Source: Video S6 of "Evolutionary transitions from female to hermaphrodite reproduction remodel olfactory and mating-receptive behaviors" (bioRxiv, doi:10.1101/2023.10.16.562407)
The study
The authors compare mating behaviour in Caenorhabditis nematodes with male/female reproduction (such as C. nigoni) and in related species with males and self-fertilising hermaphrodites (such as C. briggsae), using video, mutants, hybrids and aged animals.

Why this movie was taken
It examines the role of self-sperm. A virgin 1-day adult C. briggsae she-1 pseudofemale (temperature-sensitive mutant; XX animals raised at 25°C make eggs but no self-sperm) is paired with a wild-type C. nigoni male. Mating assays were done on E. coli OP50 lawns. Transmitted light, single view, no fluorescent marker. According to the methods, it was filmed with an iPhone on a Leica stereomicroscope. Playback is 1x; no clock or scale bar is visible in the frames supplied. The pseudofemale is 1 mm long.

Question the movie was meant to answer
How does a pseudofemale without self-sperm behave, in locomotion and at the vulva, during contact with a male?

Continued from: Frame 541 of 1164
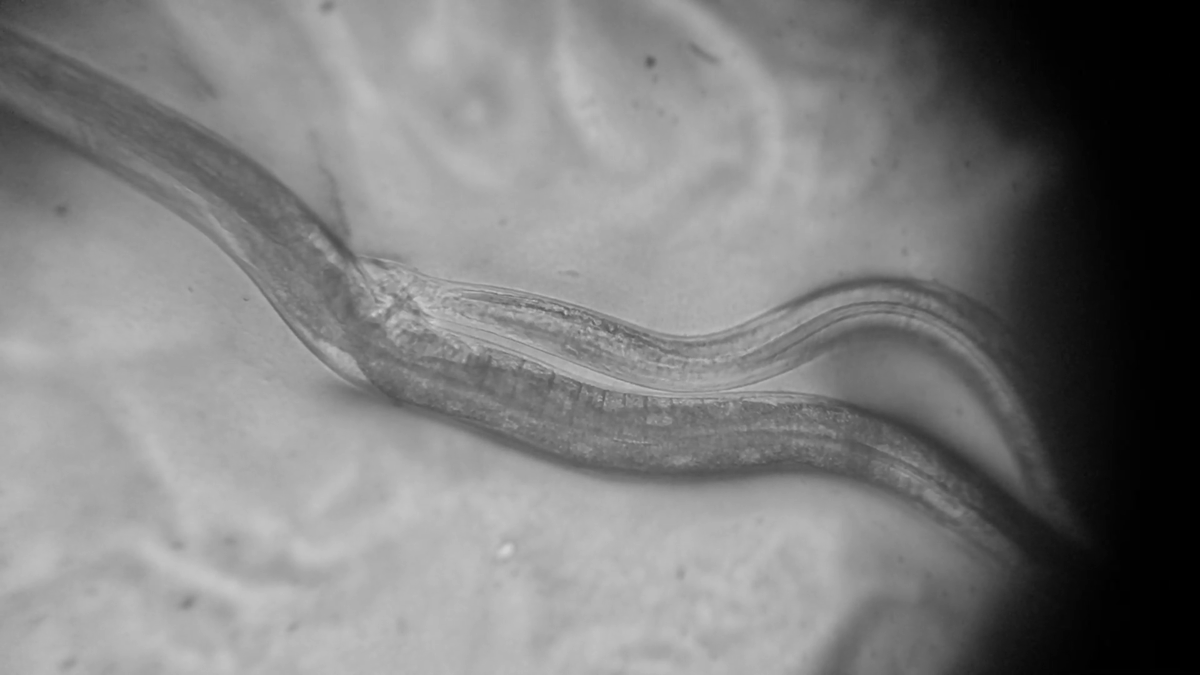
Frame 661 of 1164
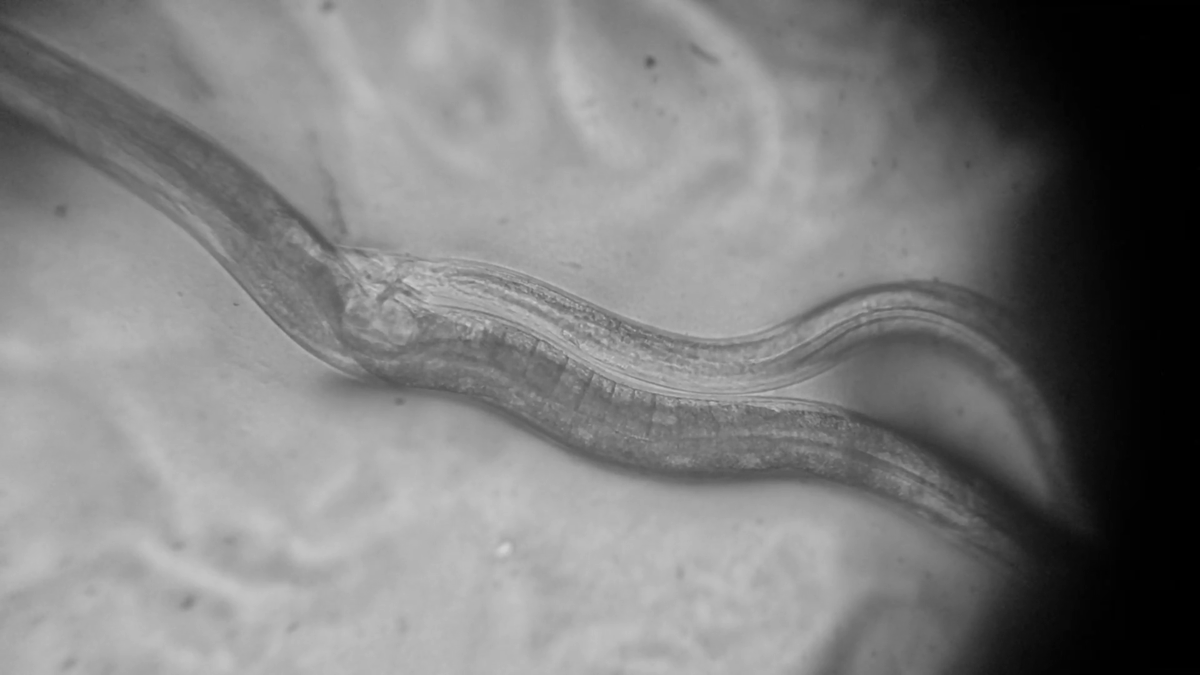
The male is probably now ejaculating into the pseudofemale's uterus. A pale, rounded, finely granular mass appears inside her body beside the inner end of the inserted rod early in the interval. It then swells steadily, spreads to both sides of the vulva and bows her darker tissue, probably gut, around it. A displaced oocyte is possible, but progressive enlargement at the spicule tip better fits sperm and seminal fluid filling the uterus. I cannot resolve individual sperm or follow flow inside him. The mass appears about 415 frames after the rod entered, roughly 14 seconds if the recording runs at about 30 frames per second. In C. elegans, sperm are released 17.2 ± 6.5 seconds after insertion (PMC1564418), so the delay fits the male's normal sequence.

Just before and as the mass appears, both bodies bend quickly around the vulva, closing the gap beneath his posterior body. The bending then almost stops while the mass keeps growing. She keeps contact without an escape wave, which goes beyond tolerance: without self-sperm, she probably accepts insemination.

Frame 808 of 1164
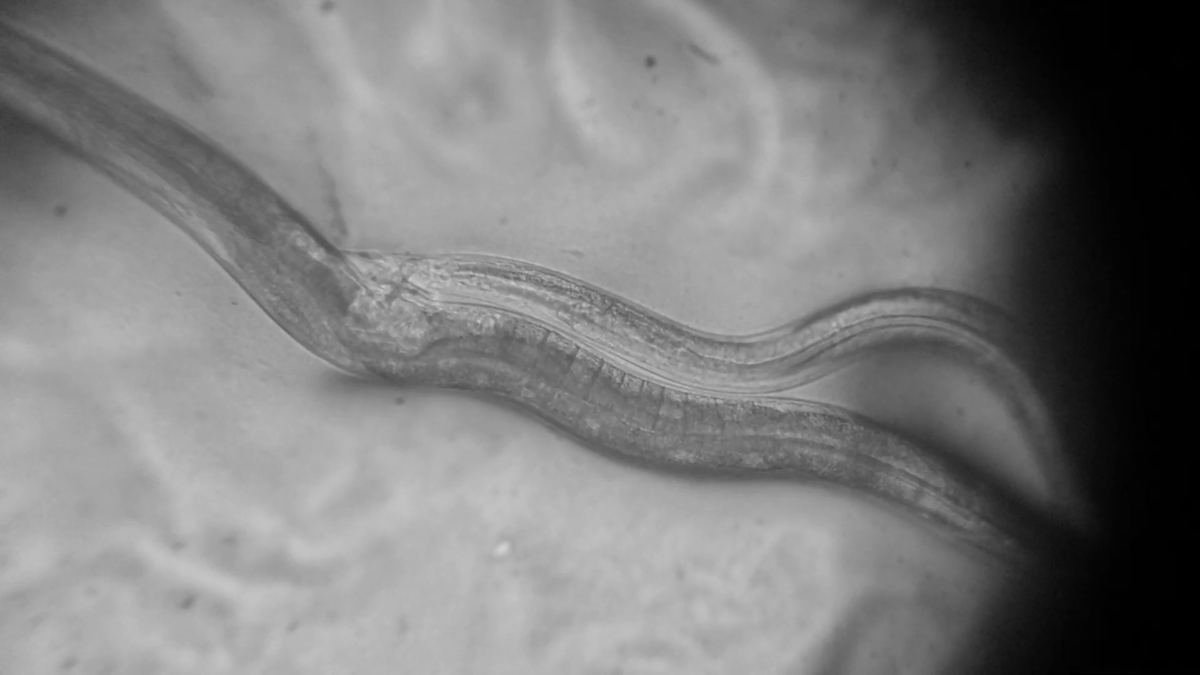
The male probably continues to fill the pseudofemale's uterus, though filling slows. The pale mass under his tail grows by roughly a third during the first two-thirds of the interval, pushing its edge farther toward her stacked oocytes and deeper against her gut, then levels off. Its smooth, rounded outline becomes coarser and more granular late on, which could be sperm packing or mixing in seminal fluid. A displaced oocyte should not keep enlarging in this way. In C. elegans, release is followed by continued transfer, and the whole process from insertion to spicule withdrawal takes about 90 seconds (PMC1564418), so transfer is still expected at this stage.

The nearest oocyte partitions lie slightly farther from the vulva, perhaps pushed by the filled uterus. His crossed rods stay at the junction, consistent with spicules still anchoring him. She makes no escape wave and visibly expels nothing, so her quiet acceptance extends through the visible filling.

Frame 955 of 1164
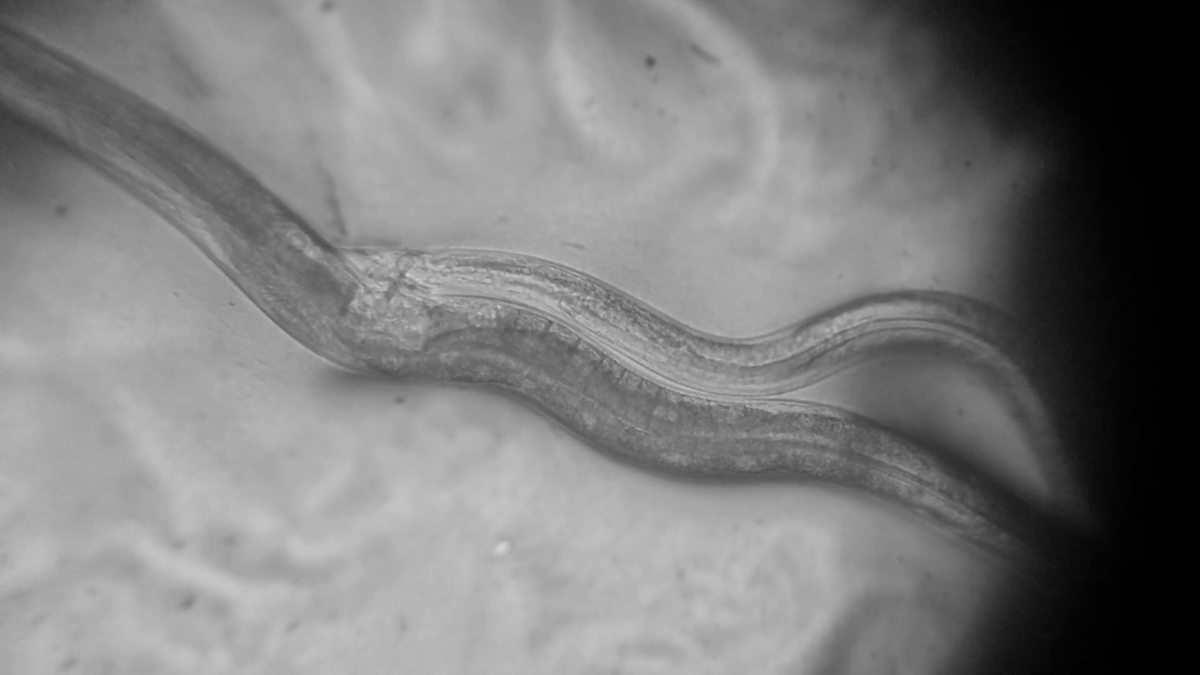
The male remains locked on the pseudofemale's vulva, and she probably still holds his ejaculate in her uterus. The pale, granular mass stays beneath his tail with a blunt edge against her darker tissue, and does not clearly advance along the oocyte stack. It could still be packing more tightly, but its area changes only slightly, so any transfer now is too small to see.

The dark rods keep crossing at the junction, consistent with inserted spicules holding the vulva open. Both animals' bends deepen slightly together as the male's body arches a little more in front of his tail. She starts no escape wave and visibly expels nothing, so without self-sperm she remains quiet well beyond the probable onset of insemination.

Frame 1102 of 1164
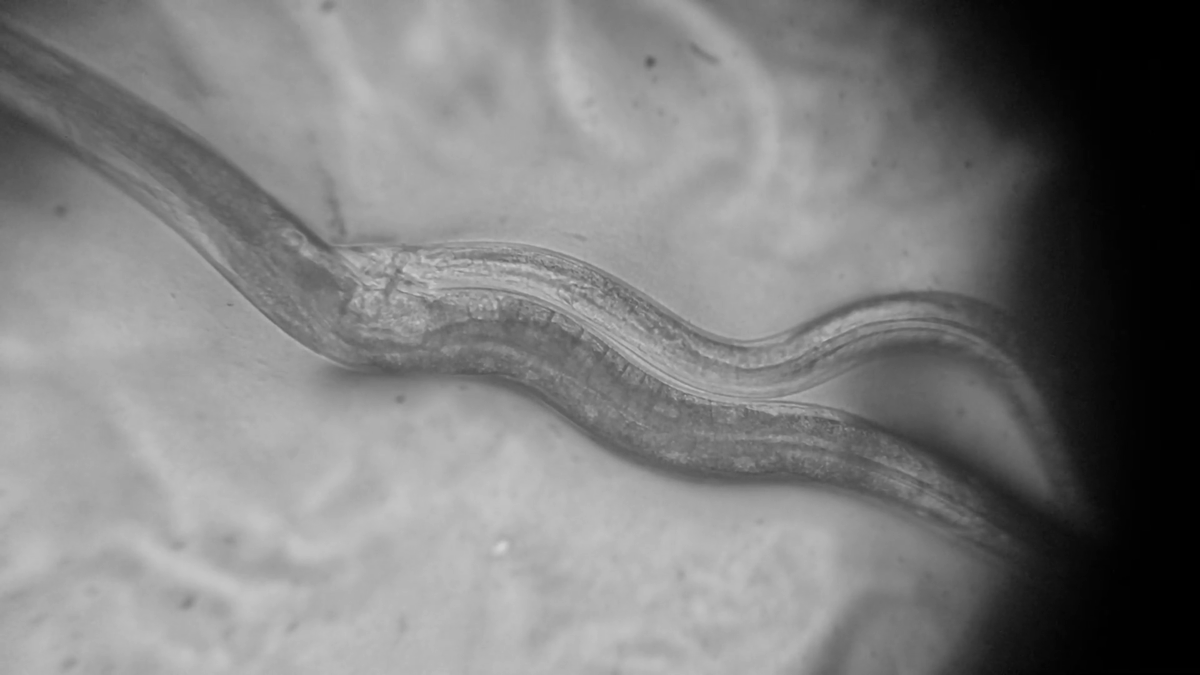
The pseudofemale continues to accept the male, and copulation goes on with little change. His tail stays fixed over her vulva, and the dark crossed rods remain at the junction, so the spicules are probably still anchoring him. The pale, granular mass beneath his tail holds its place and size beside her dark gut. Its edge softens slightly near the end without advancing along the oocyte stack, so focus could explain that. If the mass is ejaculate, most of the visible filling happened earlier, and she has retained it with no visible leakage or expulsion.

Both bodies bend slowly a little further beside the vulva, with his arch and her oocyte-bearing region moving together. This continues the earlier gradual trend and could reflect his ventral muscle tone or a slow bend of hers; it is not an escape wave. Her quiet contact therefore lasts nearly to the end of the recording, as expected if lacking self-sperm favours receptivity, though this one pair cannot show that sperm absence is the cause.

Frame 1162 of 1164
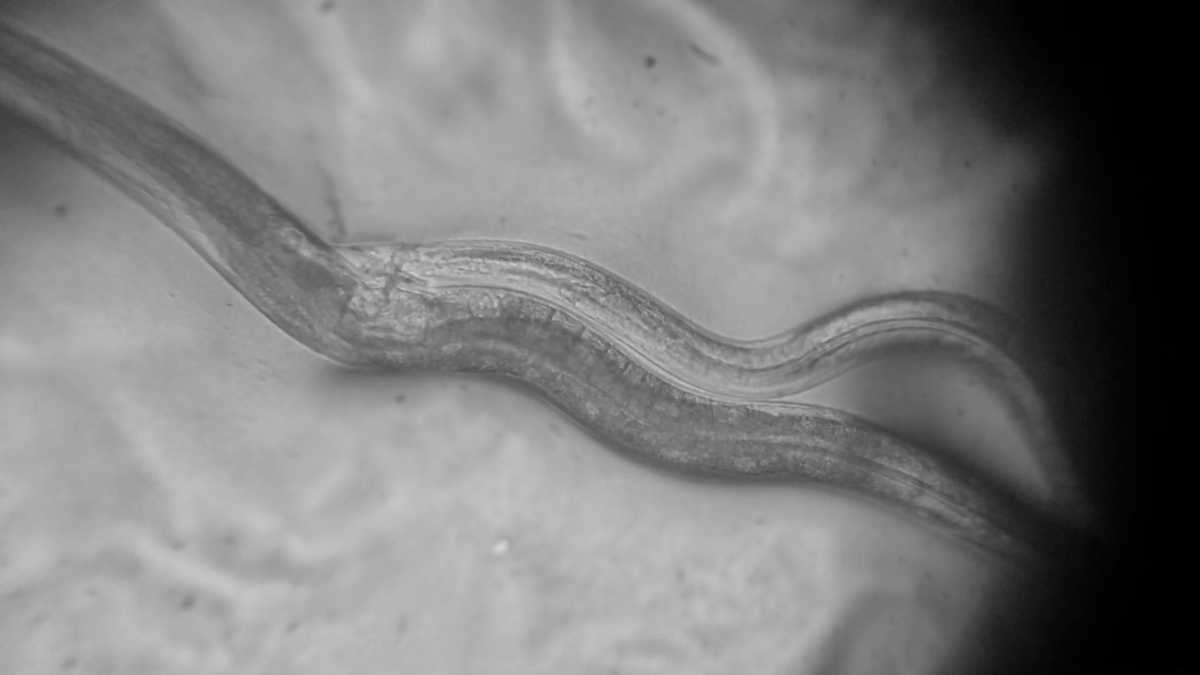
The pseudofemale is still coupled to the male as the recording ends, and neither animal shows any sign of finishing copulation. His tail stays over her vulva with the dark crossed rods at the junction, so his spicules probably remain inserted and hold the slit open. The pale, granular mass beneath them neither grows nor moves along the oocyte stack, giving no evidence of further transfer, and nothing leaks out. Both bodies bend together by only a sliver more, continuing the slow earlier trend.

The movie therefore ends before spicule withdrawal, and cannot show whether she later expels the ejaculate or resumes crawling. From the male's arrival onward she made no escape wave; her body beside the vulva bent slowly, by about a body width in all, without breaking contact. Her vulval folds parted around his spicules, and she probably received his ejaculate. That is female-like receptivity in an animal expected to lack self-sperm, but linking it to sperm absence requires comparison with sperm-bearing hermaphrodites.

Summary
Nematode mating joins a male sensory-motor programme to the partner's control of locomotion and vulval muscles. In C. elegans, males scan backward, stop at the vulva, prod with spicules, insert them and ejaculate. Times are frame numbers; durations assume about 30 frames per second, inferred from the companion C. nigoni recording.

The C. nigoni male began tail-first on the pseudofemale's ventral surface (1) and surged backward toward her vulva, while she slid about a third of a body width along her own track (about 33–60) and then stopped. His fan reached the vulva by 85. Her vulval folds parted into two lips around 119–131, and a spicule shaft swung into the gap by about 151, then stayed there to the end (1162).

A slow bend shared by both animals began after about 373, was fastest around 541–590 and then nearly stopped. At about 565–575 a pale granular mass appeared beside the inner end of the rod. It grew quickly to 661, more slowly to about 800, and then held nearly steady to 1162. This is probably ejaculate filling the uterus. Stacked oocyte-like units and the absence of visible embryos fit a lack of self-sperm.

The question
Mostly yes, for this pair. In locomotion, the pseudofemale made one brief slide during scanning, then stopped as the male's tail neared the vulva and made no escape wave afterward, about 36 seconds (85–1162). Her only movement then was a slow bend, about a body width in all, which he may have driven. At the vulva, her folds parted and admitted his spicules within about 2 seconds of contact (85 to 151), and she probably received and retained ejaculate (565 onward). This is female-like receptivity.

His tail overlapped the slit, so her own muscle contraction cannot be separated from his pushing, and individual sperm were not resolved. In the companion C. tropicalis recording, a sperm-bearing hermaphrodite kept crawling with the male attached, but that is a different species and pairing. One pseudofemale without a sperm-bearing C. briggsae control cannot show that lacking self-sperm causes this behaviour.

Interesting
1. Entry was fast but ejaculation was not: about 14 seconds separate insertion (about 151) from the first pale mass (about 565). In C. elegans, release comes 17.2 ± 6.5 seconds after insertion (PMC1564418), so the wait is probably the male's own initiation step and not resistance by her. Labelled sperm imaged in the seminal vesicle and vas deferens would test this in C. nigoni.

2. The uterus apparently swelled without visible expulsion (565–1162). In C. elegans, accumulation of unlaid eggs, perhaps by stretching the uterus, promotes vulval muscle activity (PMC5142809), so she may suppress that response, or his tail may plug the vulva. The swelling is clear; its identity as ejaculate is likely. Labelled seminal fluid and calcium imaging, continued past withdrawal, would test retention.

3. The shared bend was fastest just before and as the mass appeared (541–590). It may be part of the male's ejaculatory posture, her response to it, or coincidence; one event cannot tell. Curvature tracking over many pairs, or optogenetic inhibition of muscle in one animal at a time, would show which animal leads and whether the link to transfer holds.

